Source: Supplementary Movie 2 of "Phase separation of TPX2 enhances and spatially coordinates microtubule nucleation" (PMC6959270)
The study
The authors use purified proteins and cytosol isolated from Xenopus laevis eggs to study how the microtubule-associated protein TPX2 works with tubulin in branching microtubule nucleation, in which new microtubules start along existing ones.

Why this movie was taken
To follow TPX2 in cytosol in which microtubules can form. Purified GFP-TPX2 (50 nM, mono-dispersed when added) was mixed into meiotic egg cytosol, which contains no intact cells. Green is GFP-TPX2; red is fluorescent tubulin, marking microtubules (Cy5 in the movie description, Alexa568 in the figure legend); blue, appearing cyan, is EB1, which tracks growing microtubule plus ends. The panels are not labelled; from their colours, left is TPX2, middle is tubulin with EB1, and right is the merge. Oblique-TIRF microscopy near the coverslip; one frame every 10 s, with the printed clock running from 00:00 to 19:50 (min:s). Scale bar 5 µm.

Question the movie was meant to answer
Where is TPX2 over time, relative to microtubules and their growing ends?

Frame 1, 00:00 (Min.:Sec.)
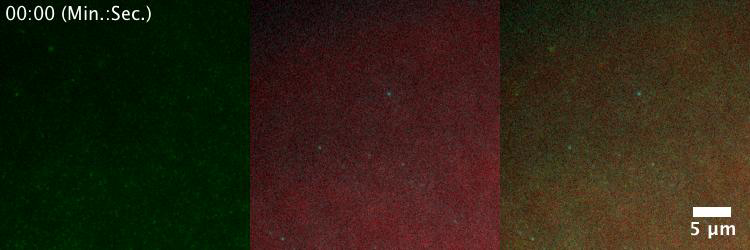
The system is meiotic Xenopus egg cytosol, which supplies soluble tubulin and the nucleation machinery without cells or centrosomes. In earlier work on this extract, branching nucleation needed TPX2, augmin and the γ-tubulin ring complex: augmin and TPX2 help place γ-tubulin ring complexes on the side of an existing microtubule, where they template a daughter growing at a shallow angle with the same polarity. Repeated rounds build a fan-shaped network with plus ends outward. In cells, RanGTP releases TPX2 from importins near chromosomes; here added GFP-TPX2 probably raises the active pool. EB1 recognises the freshly added, GTP-like lattice at growing plus ends, so TPX2 can be compared with both lattice and tip: does it coat older microtubule, follow the tip, or gather before any microtubule exists?

At time zero tubulin is almost entirely unpolymerised, giving a diffuse haze with no resolvable filaments. TPX2 is likewise mostly dispersed, with only a few faint puncta and no linear pattern, as expected without a lattice to bind. A handful of isolated EB1 spots may mark the tips of the first, very short microtubules, although a single frame cannot separate these from EB1 particles stuck to the glass. Those spots have no obvious TPX2 partner.

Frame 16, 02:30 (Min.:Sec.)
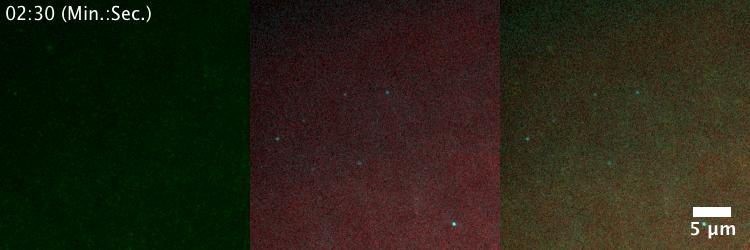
The cytosol is still in a lag phase. Tubulin remains soluble, with no resolvable filament by 02:30, so TPX2 has no visible lattice to coat and shows only the same few stationary, faint puncta. Adding TPX2 therefore has not produced a detectable microtubule burst within this time. That is probably because branching needs a mother microtubule, and spontaneous nucleation of the first one is slow and rare.

The EB1 spots now split into two kinds. One visible from the start, and another present from about 00:30, barely move, whereas tips in this extract typically grow several micrometres per minute. A bright one that appears at about 02:10 has also held its place until 02:30. These are therefore more likely EB1 stuck to the glass than growing ends, which revises my earlier suggestion for the persistent spot. Other spots come and go within a frame or two and could be short-lived tips or passing particles. None has a clear TPX2 partner. The slight dimming of the TPX2 haze could be bleaching and does not by itself show redistribution.

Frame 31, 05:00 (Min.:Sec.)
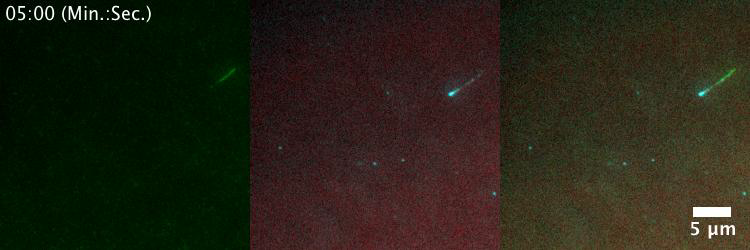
The lag has ended at one site: a microtubule has nucleated and is growing, and TPX2 is loading onto its older lattice. EB1 first appears there as a blurred spot at about 04:10. By 04:30 it forms a bright leading tip, which then advances about 4 µm in 30 s, roughly 8 µm/min, typical of plus-end growth in this extract (PMC6519983).

TPX2 is faint at the trailing end at 04:40, but by 05:00 it covers some 3 µm of lattice, leaving the stretch just behind the tip nearly bare. No TPX2 accumulation is visible here beforehand. TPX2 therefore follows polymerisation, probably because binding along the lattice takes time, although EB1 or tip structure could also exclude it.

A second EB1 spot behind the leader at 04:40 may be another plus end, such as an early branch, but no separate filament is resolved. The bright EB1 spot from 02:10 stayed put until about 04:00, so it was probably a stuck particle.

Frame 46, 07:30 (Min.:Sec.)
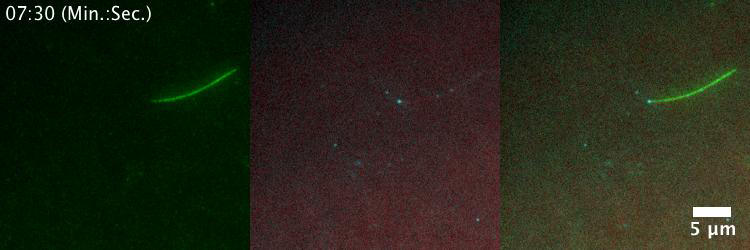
The microtubule keeps elongating from one end and then nearly stalls, while TPX2 fills in behind it. The EB1-marked tip advances about 4 µm by 05:50, but only about 1 µm between 06:20 and 07:30, and its comet shrinks to a compact spot, as expected when growth slows. The opposite end stays put, so the lattice neither slides nor shortens there.

TPX2 lags the tip by 2–3 µm at 05:20–05:50, closes most of that gap by 06:20, holds its front while the tip creeps ahead by about 1 µm, then catches up by 07:30. It now abuts EB1 along a roughly 12 µm track. A gap that shrinks as growth slows favours slow TPX2 loading over strict exclusion, although the small EB1 cap may still bind it poorly. TPX2 could also influence the tip directly; with purified proteins it makes catastrophes rarer and depolymerisation slower (PMC5679754), but the near-stall could equally come from an obstacle or surface contact.

EB1 spots appear within the lattice at 05:50 and 07:30, candidate plus ends of daughters running along the mother, but no separate branch is resolved.

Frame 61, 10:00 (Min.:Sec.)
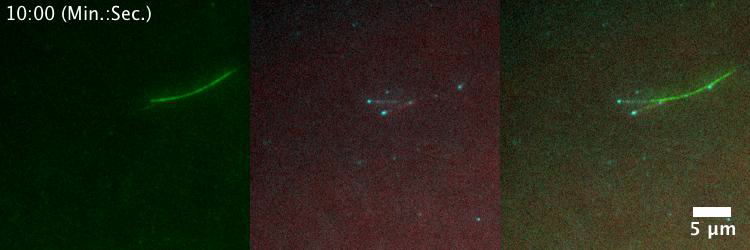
The first resolvable daughter microtubule has branched from TPX2-coated lattice of the mother. A bright EB1 spot appears on the mother at 09:20, about 11 µm from its old end and 2 µm inside the outer limit of TPX2. By 09:40 an EB1 tip has left the mother's side there, and it advances about 1.8 µm more by 10:00, roughly 5 µm/min. It diverges at about 20° and points the same way as the mother's plus end, which is the geometry expected of branching nucleation. This stretch had carried TPX2 for about 3 min, so lattice loading precedes the branch here. The site lies about 5 µm behind the mother's tip; in other extract work no first branch arose within about 2 µm of the plus end (PMC6519983). Recruitment of augmin and γ-tubulin ring complexes is likely but unseen.

The mother's tip also escapes its near-stall, adding about 4 µm, mostly after 08:20. TPX2's front barely moves, leaving this new lattice largely bare while weak EB1 lines it. Close TPX2 therefore did not permanently block growth, and its lag persists although growth is slower than at first, so growth rate alone does not set the gap. A depleted TPX2 pool, unfavourable young lattice or competition with EB1 could contribute.

From 09:50 another EB1 spot near the mother's old end shifts slightly toward its plus end and may be a second nascent daughter.

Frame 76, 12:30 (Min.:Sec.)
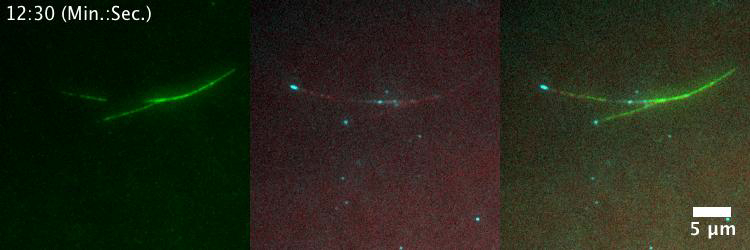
The network is now extending through three plus ends, while TPX2 binding proves selective along the lattice. The mother's plus end advances about 10 µm, accelerating from roughly 2 to 7 µm/min, and its EB1 comet lengthens as expected. The daughter adds about 3–4 µm by 10:50, then nearly stalls. TPX2 coats it from the base outward, trailing its tip by about 2 µm and largely catching up as it slows, repeating the mother's early pattern.

The EB1 spot that appeared near the mother's old end at 09:50 runs steadily along the coated mother, covering about 11 µm by 12:30 at 4–5 µm/min. TPX2 brightens by roughly half behind it, as expected if a second microtubule is growing alongside the mother. The two filaments are too close to resolve, but this is probably another daughter with the same polarity.

TPX2 appears on the mother's newest lattice from about 11:30, behind the fast tip, yet skips about 5 µm of older lattice where EB1 signal persists. This weakens my earlier idea that bare lattice was simply too young. Lattice state or competition with EB1 could explain the gap.

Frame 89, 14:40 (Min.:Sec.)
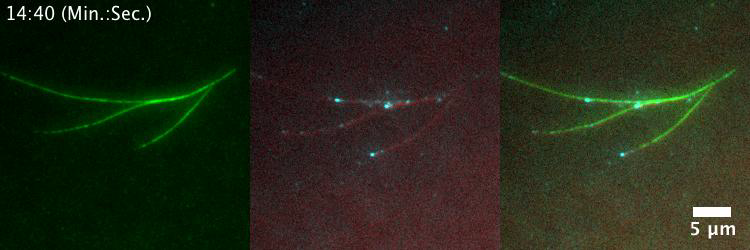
The network now branches from TPX2-coated lattice at several places, and each new microtubule acquires TPX2 behind its plus end. A branch leaving the mother about 5 µm from its old end appears at 12:40 already about 5 µm long, too far for 10 s of growth, so it probably grew outside the illuminated layer first. It is then almost TPX2-free beyond its base, faintly coated over its older half by 13:10 and largely covered by 13:40. Its tip advances at roughly 9 µm/min, nearly pauses around 13:20–13:40, then resumes at about 4–5 µm/min with TPX2 again trailing.

The first daughter escapes its stall after 13:10, grows about 7 µm, then slows and loses most EB1 by 14:40. A second EB1 spot advances along it, probably another plus end overlapping it.

The mother's tip leaves the field around 14:00. The plus end that has been running along the mother crosses its TPX2 gap between 13:00 and 13:40, and TPX2 then spreads in behind it from the old side, filling the gap by about 14:10. That order favours a second, overlapping microtubule that accepts TPX2 in the usual delayed way, although the old lattice may also have become permissive.

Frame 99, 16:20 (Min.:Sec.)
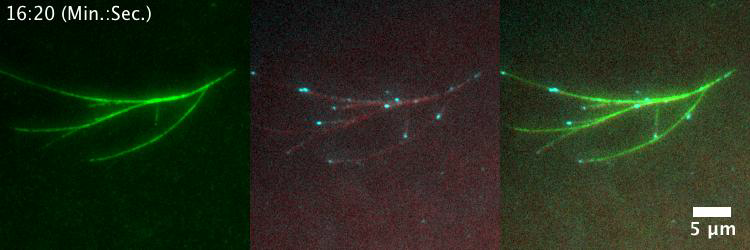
Branching is multiplying: more EB1-marked plus ends now move through the network, many along existing TPX2-coated tracks, as expected if each new microtubule provides more lattice for nucleation. A branch between the mother and first daughter shows a bright EB1 tip by 15:20 and is TPX2-coated at its base by 16:20. Another appears beside the daughter at 16:00, some 5–6 µm long, too much for 10 s of growth, so it probably entered the illuminated layer. TPX2 is then confined to its base; the outer part is faintly coated 20 s later, as its EB1 dims and it barely advances.

The lower branch grows at about 5 µm/min until 15:50, then stalls; TPX2 narrows its lag from roughly 2.5 to 1 µm. The first daughter regains EB1, adds 2–3 µm, then stalls again, so TPX2-coated ends can resume growth.

A nearly perpendicular filament joins the mother. It is glimpsed at 15:30, about 2 µm long with a bright EB1 spot at its far end, is mostly lost from view, and is back by 16:20, TPX2-coated and about 5 µm long with EB1 still at the far end. Its plus end therefore points away from the mother. That favours a daughter deflected from the usual shallow angle, with a crossing filament less likely.

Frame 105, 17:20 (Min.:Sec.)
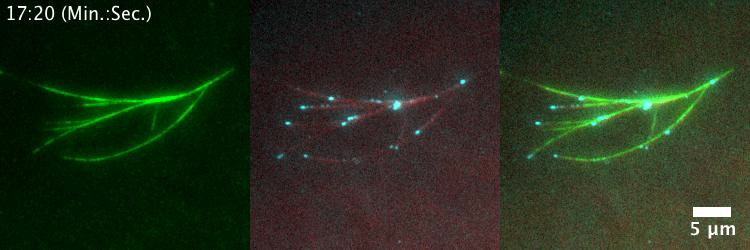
The network is adding plus ends while individual microtubules stop and start, and TPX2 coverage keeps depending on how fast each tip moves. The branch between mother and daughter creeps until 17:00, then grows about 2.6 µm in 20 s. Its TPX2 front hardly moves, leaving roughly 4 µm bare, with faint EB1 along part of it. By contrast, the branch beside the daughter nearly pauses and becomes well coated. The lower branch escapes its stall, adding about 3 µm, with TPX2 still 1–1.5 µm behind.

New EB1 tips run outward along the TPX2-coated daughter. One of them leaves its coated track and extends about 3.5 µm from 16:30, with almost no TPX2 near its tip, so it probably marks another new branch. An intense EB1 focus flares where the branches converge, probably several nascent plus ends.

The daughter's outermost TPX2 segment, some 3–4 µm, vanishes by 17:20, and TPX2 on the mother's outer stretch has also faded since about 16:30. Rapid shrinkage is plausible for the daughter alone, but fading of both suggests that this side of the fan has lifted from the illuminated layer.

EB1 at the far end of the steep microtubule drifts away from the mother, again favouring a deflected daughter, although the lower branch overlaps there.

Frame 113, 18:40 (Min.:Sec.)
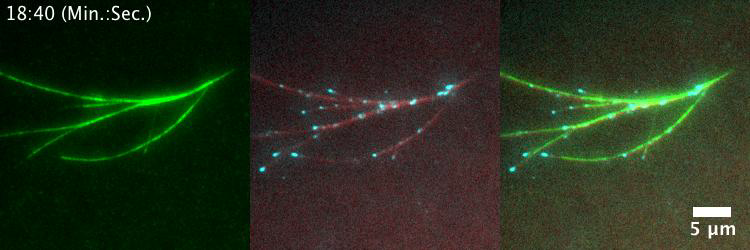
New plus ends now emerge in bursts where TPX2-coated tracks overlap. The EB1 focus at the convergence, well along the mother and where TPX2 is brightest, disperses, flares again around 17:50–18:10, then gives way to several separate EB1 spots. Another cluster appears nearer the mother's old end by 18:40, where TPX2 is weaker. These probably mark new plus ends running along existing tracks, although individual filaments are unresolved.

TPX2 still trails growth. The branch between mother and daughter extends about 3 µm more by 18:00, leaving a long bare stretch that disappears by 18:20; catastrophe is plausible, but it may have lifted away. The lower branch barely moves until 18:30, then its tip jumps about 1.4 µm in 10 s; TPX2 stays put, widening the bare stretch to roughly 2 µm. The leading tip of the branch just above also advances about 2–3 µm beyond its nearly stationary TPX2 front, while a second EB1 spot follows along the coated lattice.

The first daughter's lost outer segment is back, TPX2-coated, by 17:40, fades around 18:00–18:10 and returns by 18:30, and TPX2 on the mother's outer stretch brightens again by 17:50. Return within 20 s, already coated, favours movement through the illuminated layer over shrinkage.

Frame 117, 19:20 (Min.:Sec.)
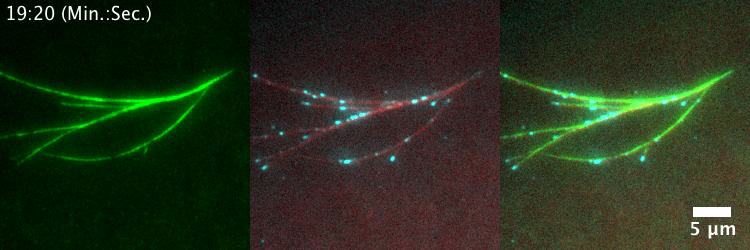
The network keeps adding plus ends, and they all run outward along older, TPX2-coated tracks. The EB1 cluster near the mother's old end spreads and shifts about 3 µm outward at roughly 5 µm/min. This supports reading it as a burst of growing ends rather than stuck EB1. By 19:20 strings of EB1 spots line the mother and first daughter beyond the convergence, probably overlapping daughters sharing polarity.

On the lower branch, an EB1 spot advances steadily about 3.5 µm along the coated lattice, so existing TPX2 does not prevent a microtubule growing alongside. TPX2 also fills nearly 2 µm of that branch's previously bare outer stretch; the leading tip can no longer be distinguished where a neighbouring branch overlaps.

The branch between mother and daughter advances early, then pauses from about 19:00, and TPX2 closes most of its gap. This again favours delayed lattice loading over tip tracking. A short, steep spur on the lower branch carries EB1 that brightens by 19:20, but it barely lengthens.

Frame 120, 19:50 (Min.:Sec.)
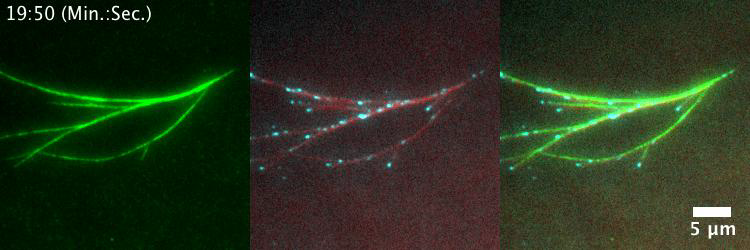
The branched network is still expanding, and its newest growing ends again run ahead of TPX2. Two EB1 tips travel together about 3 µm along the TPX2-coated mother, at 6–7 µm/min. Another EB1 group moves about 4 µm beside the branch between mother and daughter, drifting off its coated track with little TPX2, so it probably marks a separate, newer microtubule.

On the lower branch, EB1 splits into two spots by 19:40. One moves outward and away, ending about 1.6 µm from the other with almost no TPX2, suggesting a nascent branch. The spur, which barely lengthened before, now grows about 1 µm before pausing, and TPX2 extends along it behind EB1.

Across the movie, TPX2 loads onto lattice after polymerisation, and resolved branches emerge from coated regions. This fits TPX2 marking older lattice for nucleation, probably by concentrating tubulin or γ-tubulin ring complexes there. However, TPX2 was not removed here, and neither augmin nor those complexes were visible, so the movie shows order and place, not cause.

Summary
In this egg cytosol, the first microtubule is slow to form, but each microtubule then supplies lattice from which others can branch. For about 4 min there were no resolvable filaments, and TPX2 stayed diffuse apart from a few faint puncta. A mother microtubule nucleated around 04:10–04:40 and grew at first at about 8 µm/min from an EB1-marked plus end, while its other end stayed put. TPX2 loaded behind the tip and coated about 12 µm by 07:30. The first resolved daughter left this coated lattice at 09:20–09:40, at a shallow angle and with the same polarity; from 09:50 a second plus end ran along the mother itself. More branches followed from 12:40, some probably entering the illuminated layer after growing elsewhere. From about 15:30 plus ends multiplied, and by 19:50 many EB1 spots lined a polarized fan. TPX2 was brightest where tracks overlap, about 9–13 µm from the mother's old end, and weaker on the oldest few micrometres. In earlier work, augmin and γ-tubulin ring complexes carry out branching with TPX2 (PMC6519983, PMC6959992); neither was visible here.

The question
TPX2 sits along microtubule lattice, usually behind growing plus ends, and shows no visible accumulation at a site before a filament appears. At 04:40–05:50 EB1 leads TPX2 by 2–3 µm; by 07:30, after growth slows, TPX2 reaches the EB1 spot. Branches repeat this at 10:50, 12:40–13:40 and 17:20. At 19:50 TPX2 is strongest on the shared tracks, while several EB1 tips have little. Other extract work also found slow TPX2 binding that leaves plus ends mostly bare (PMC6519983). The movie answers the location question clearly for isolated tips, but only partly inside bundles, where overlapping filaments hide individual ends. It cannot exclude sparse TPX2 at tips, nor show that TPX2 causes branching; in the study's titration movie, fans form at 50 nM TPX2 and above but not at 0–25 nM.

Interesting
1. TPX2 skipped about 5 µm of the mother between about 11:30 and 13:10, although newer lattice was coated. The gap filled by 14:10, after the second plus end had crossed it, with TPX2 following behind. An overlapping second microtubule is the likelier source of the new TPX2; why the first one's lattice stayed bare is unknown. Sparse tubulin labelling with single-molecule TPX2 could count filaments and measure binding rates.

2. Tips stalled and resumed, often as TPX2 caught up (06:20–08:20, 13:10, 17:00). TPX2 may slow growth, or slow growth may simply let it catch up. The pattern is clear, the direction of cause uncertain. Varying TPX2 dose and scoring pauses against its arrival, with purified tubulin too, would help.

3. EB1 flared where branches converge (17:20, 17:50–18:10) and near the mother's old end (18:40), and the latter cluster moved outward by 19:20. Nucleation may come in local bursts; overlapping tips or focus changes could mimic this. Confidence is moderate. Labelled augmin and γ-tubulin, with event times tested against random nucleation scaled to lattice length, could decide.

